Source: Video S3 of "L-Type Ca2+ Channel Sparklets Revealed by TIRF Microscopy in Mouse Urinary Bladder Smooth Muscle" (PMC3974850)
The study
The authors cut strips of smooth muscle from the bladders of 6-10 week old male C57BL/6 mice, remove the urothelium, and use an adapted TIRF microscopy approach to look at calcium signals in the intact muscle and test drugs on them.

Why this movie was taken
It is an example recording from a strip loaded with the calcium indicator Oregon Green BAPTA-1 AM (greyscale, brighter when calcium rises); the caption names no drug. The strip lies serosal side down on the coverslip under a small weight, perfused with oxygenated Krebs solution at 25 °C. TIRF excitation (488 nm, 60x objective) is meant to light only about the first 100 nm above the glass. Single panel; the outlines numbered 1 and 2 are regions of interest drawn by the authors. Recordings are 2000 images at 150 Hz, about 13.3 s; the file has 2000 frames but only about 500 distinct ones. No clock is printed. Scale bar 10 µm.

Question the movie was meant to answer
Does fluorescence change in this strip during the recording, and if so where, when, over how large an area, and does any change spread?

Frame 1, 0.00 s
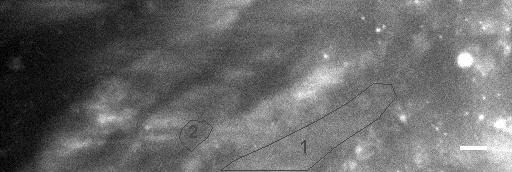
The tissue is detrusor, the bladder wall muscle that contracts to expel urine. Its long, spindle-shaped smooth muscle cells run in parallel bundles, seen here as diagonal streaks, and gap junctions can couple neighbours electrically. From other work, an action potential opens L-type calcium channels and raises calcium along a whole cell almost at once. ATP from parasympathetic varicosities opens P2X1 channels and gives small local transients, while ryanodine or IP3 receptors on the sarcoplasmic reticulum can produce sparks or slower waves. Size, speed and spread help tell these apart, and the recording tests for them in muscle with no drug named.

In this frame the strip gives only a baseline. Oregon Green BAPTA-1 fluoresces appreciably at resting calcium, so the brighter streaks may simply be better-loaded cells or cells pressed closer to the glass. Their soft, overlapping edges suggest light from deeper than 100 nm. The compact bright spots are probably trapped dye or other small structures; a still cannot show whether any is an active site. The muscle in region 1, about 70 µm along the bundle, and in region 2, about 12 µm across, does not stand out from its surroundings, so neither shows an evident calcium rise yet.

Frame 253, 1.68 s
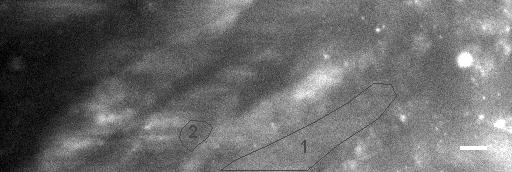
The muscle is already producing small, brief calcium events, although neither outlined region fires as a whole. A site about 14 µm from region 2, near the upper paired streak, is bright as recording starts, about 20% above its later baseline, and has decayed by 0.2 s. At about 0.9 s a spot some 6 µm across lights at the border of region 2 next to the paired streaks, gains about 17% and is gone within 0.2 s. Others follow at 1.23 s on the flank of the long bright cell and at 1.52 s near the first site. About a dozen are detectable in this interval.

Each rises and falls in place in roughly 0.1 s. That suits calcium entering or being released at one point and then diffusing away. Openings of L-type channel clusters (sparklets), ryanodine-receptor sparks and ATP-gated P2X1 entry could all look like this, and nothing here separates them.

No cell shows the whole-length flash expected of an action potential. The pinpoint spots dim without widening or moving appreciably, so bleaching of trapped dye explains them better than a focus shift.

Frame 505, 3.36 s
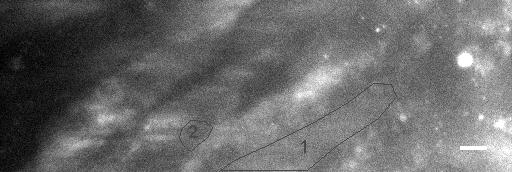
Local calcium events continue across the bundle while region 1 stays at baseline. The clearest comes from the long bright cell at 1.87-1.97 s, where a patch about 5 µm across rises some 12% and fades within about 0.1 s. The cell is therefore well loaded with dye and also active, but only at points; it does not light along its length. A weaker event touches the tip of region 2 at 2.24 s, and two stronger ones (about 15%) appear at 2.3-2.4 s in muscle well away from the regions. One brightens the upper paired streak at about 3.0 s.

The events are scattered and do not run from cell to cell, as expected of independent sites in muscle below its firing threshold. L-type sparklets, store-release sparks and purinergic transients remain candidates.

Slower changes lie underneath. Pinpoint spots keep dimming at constant width, which fits bleaching, while the bright cell and paired streaks gain gradually on the rest. The frames seem rescaled to a nearly constant mean, so this gain is relative and cannot be read as a slow calcium rise.

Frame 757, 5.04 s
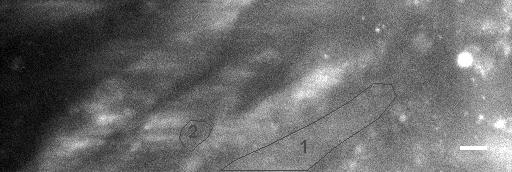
The smooth muscle in region 1 fires its large calcium transient here. It starts at about 3.49 s, reaches three quarters of its peak by 3.52 s and peaks at 3.55-3.57 s, with a mean rise of about 15% and roughly twice that where the cell leaves the field. It falls by half in about 0.14 s and is near baseline by 4.5 s.

The whole visible length, about 50 µm, rises within one or two distinct images (0.03-0.05 s). That is at least about 1 mm/s, too fast for an ordinary store-release wave. An action potential opening L-type channels fits best, with pumps and exchangers clearing the calcium, though voltage was not recorded. The rising area is about 14 µm wide, so more than one cell may take part. A fainter simultaneous rise reaches the adjoining muscle toward region 2, either scattered light or a coupled neighbour.

Small events surround it. Region 2 has a brief local rise of about 16%, some 6 µm across, at 3.41 s. During the flash two separate spots also light, one on the bright cell's flank and one near the upper paired streak. That may be shared depolarisation or chance. The bright cell then fires locally at 4.11 and 4.64 s.

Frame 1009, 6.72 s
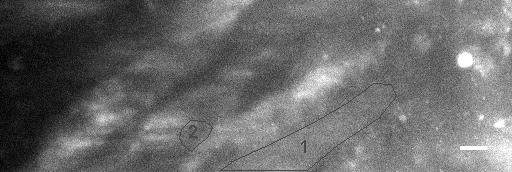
The detrusor produces one of its strongest local calcium events here while region 1 rests after its flash. At 6.24 s a spot about 4-5 µm across lights near the upper paired streak, about 14 µm from region 2, and climbs nearly 30% by 6.27 s. As it fades, a second focus about 6 µm farther along brightens at 6.37-6.40 s, and both are almost gone by 6.45 s. Calcium from the first focus may have triggered release at the second, which would be a short relay of about 50 µm/s, or two nearby sites may simply have fired in succession. The same place had already fired at the start of the recording, during the flash and close by at about 5.2 s, so it looks like a preferred site.

The bright cell also fires locally, with events of about 7-10% at 5.8-6.0 s on its flank and along its body.

Region 1 shows no second flash, so its discharge was not the start of a rapid train. Region 2 has no clear event of its own. The active sites lie outside both outlines, so the outlined areas alone would make this interval look quiet.

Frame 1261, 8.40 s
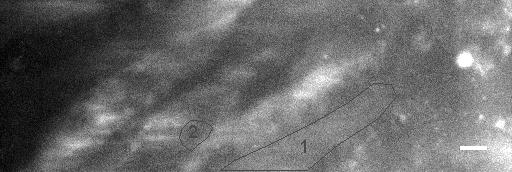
Local calcium events keep appearing through the bundle, about 17 detectable in 1.7 s, while the muscle in region 1 makes no second flash. Examples are a spot about 5-6 µm across near the lower paired streak at 7.25 s (about 11%), one on the bright cell at 7.3 s and one just outside region 2 at 8.16 s. The site near the upper paired streak fires again at 8.21 s, with a smaller gain of about 12% than in its last event. Return to the same place suggests a fixed cluster of channels or release units, or a repeatedly active nerve contact, rather than random noise.

The events stay small and separate. None recruits the length of a cell, and no delayed wave follows from the earlier flash. If they are L-type openings, they admit too little current here to bring a cell to threshold. If they are sparks, they could even restrain firing by opening BK channels, as described in other smooth muscle [PMC6930021].

The gradual gain of the paired streaks and bright cell over their surroundings continues without a step, so it marks no calcium event.

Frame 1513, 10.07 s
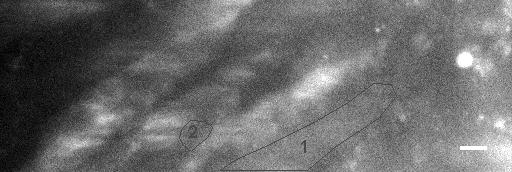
The muscle is at its quietest so far, with only about seven detectable local events and no flash in region 1 or event in region 2. Two appear at about 8.56 s, one on the bright cell's dimmer extension and one in muscle far from the regions. The small spot between the regions brightens by about 7% at 9.36 s, and the bright cell's edge by about 6% at 9.49 s. Each is over within about 0.1-0.2 s. The site near the upper paired streak, active in earlier intervals, gives no clear event.

Such a lull is expected if sites fire independently and irregularly, so it need not mean a change in membrane potential or stores. It does show that local activity is not locked to a steady rhythm.

No abrupt movement of the strip occurs near 10 s. The paired streaks gain contrast smoothly, and tissue landmarks drift sideways by well under 1 µm over the recording. Uneven bleaching or very slow settling could produce this gain, so muscle shortening out of view is not needed to explain it.

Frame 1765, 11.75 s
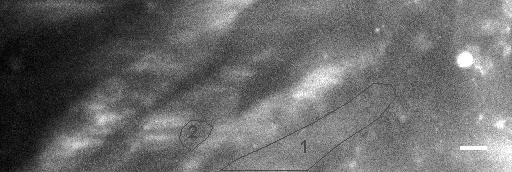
Local calcium events pick up again, about 13 in this interval, while region 1 stays unfired some 8 s after its flash. The bright cell's flank fires again at 10.40 s, from nearly the same place as its 4.64 s event, and a neighbouring point follows at 11.0 s. A spot on the far side of region 2 from the paired streaks brightens weakly at 10.9 and 11.4 s. The strongest is near the lower paired streak at 11.65 s, with a gain of about 18%, lasting just over 0.1 s, close to where an event occurred at 7.25 s.

Repeated firing from the same few places again favours fixed sites. Nothing in the movie shows whether these hold L-type channels, ryanodine receptors or P2X1 receptors facing a nerve varicosity.

The small event at the edge of region 1 at 11.57 s stays local and does not become a second flash. The paired streaks continue their slow gain, with no fast rise and decay of their own.

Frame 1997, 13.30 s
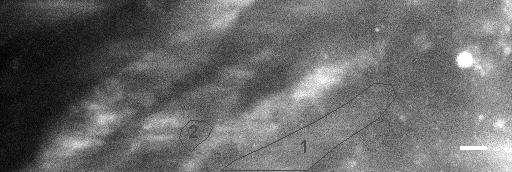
The muscle in region 2 has its main calcium transient here. It begins at about 11.97 s, peaks at 12.05 s and falls by half in about 0.1 s, returning to baseline by about 12.4 s. The region's mean rises about 12% and its brightest part nearly 20%. The rise starts inside the outline and widens to about 9 µm across, spilling slightly beyond it along the bundle. Fainter patches up to about 20 µm along the bundle brighten 0.1 s earlier, so a short wave may have arrived from there, though that lead-in is close to the noise.

This is slower to peak than the initial jump of the region 1 flash and stays local. A store-release event or short wave, or P2X1 entry, would fit; an action potential in a whole cell would not.

Near 13.0 s the muscle flanking region 1 brightens weakly, about 7%, over tens of micrometres for about 0.15 s. Its diffuse edges suggest a flash in a deeper or poorly loaded cell. Region 1's own cell does not repeat its large flash. Small events continue elsewhere, including the bright cell's flank at 12.59 s, so the recording ends with the strip active.

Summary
Detrusor smooth muscle cells lie in bundles and contract when calcium rises. In other work they fire spontaneous action potentials that depend on L-type calcium channels and can pass between cells through gap junctions [PMC13134435]. Smaller signals can come from L-type channel clusters (sparklets), sarcoplasmic reticulum release (sparks and waves) or ATP from nerves.

The strip is active throughout. Roughly a hundred local calcium rises appear in 13.3 s, mostly lasting 0.1-0.2 s and spanning about 4-6 µm, several at recurring sites. Region 1 fires one large flash at 3.5 s over at least 50 µm, best explained by an action potential, although voltage was not recorded. Region 2 has a brief local rise at 3.41 s and a larger transient, about 9 µm across, at 12.05 s. A weak, broad rise flanks region 1 at about 13.0 s.

The strip drifts sideways by well under 1 µm. Pinpoint spots dim without widening, which fits bleaching. The paired streaks and bright cell gain slowly and smoothly, but the frames seem rescaled to a nearly constant mean, so slow trends are only relative.

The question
Yes, fluorescence changes, at several scales.

In region 1 it rises from about 3.49 s, peaks at 3.55-3.57 s (mean gain about 15%, about 33% where the cell leaves the field), halves in about 0.14 s and is near baseline by 4.5 s. The visible length rises within 0.03-0.05 s, so any spread is at least about 1 mm/s. A fainter rise adjoins it, and two separate spots light at the same moment; whether these reflect spread between cells is unresolved.

In region 2 the larger transient starts at about 11.97 s, peaks at 12.05 s with a mean gain of about 12%, and is over by about 12.4 s. It widens slightly beyond the outline and may follow a faint rise farther along the bundle, but does not become a whole-cell flash.

Elsewhere, brief local rises are scattered through the muscle, with gains of about 5-28%. Most stay in place; the one at 6.24-6.45 s is followed by a second focus about 6 µm away.

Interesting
1. Local events recur at a few places, notably near the upper paired streak (0.05, 3.55, 6.27 and 8.21 s) and on the bright cell's flank. These could be sparklet sites, spark sites or nerve contacts. In the authors' paired recordings of another strip, the same detection found 55 events before and 15 with the L-type antagonist R-(+)-Bay K 8644, so L-type channels are a reasonable candidate here, with low confidence because no drug is named for this strip. ATP-evoked local transients have been imaged with the same dye in mouse vas deferens [PMC2151008]. Adding the antagonist, a P2X1 blocker and ryanodine in turn would separate them.

2. Two separate spots lit during the region 1 flash, one on the bright cell's flank and one near the upper paired streak. Current through gap junctions may have opened channels there without firing those cells. Both sites are active at other times, so chance is possible. Voltage recording from adjacent cells, over many flashes and with a gap junction blocker, would test this.

3. The region 2 transient reaches peak over about 0.1 s and widens, unlike the region 1 flash. It may be store release or a short wave rather than membrane entry alone. Confidence is moderate that it differs from an action potential and low as to its source. Depleting the stores, then blocking P2X1 separately, would show which is needed.

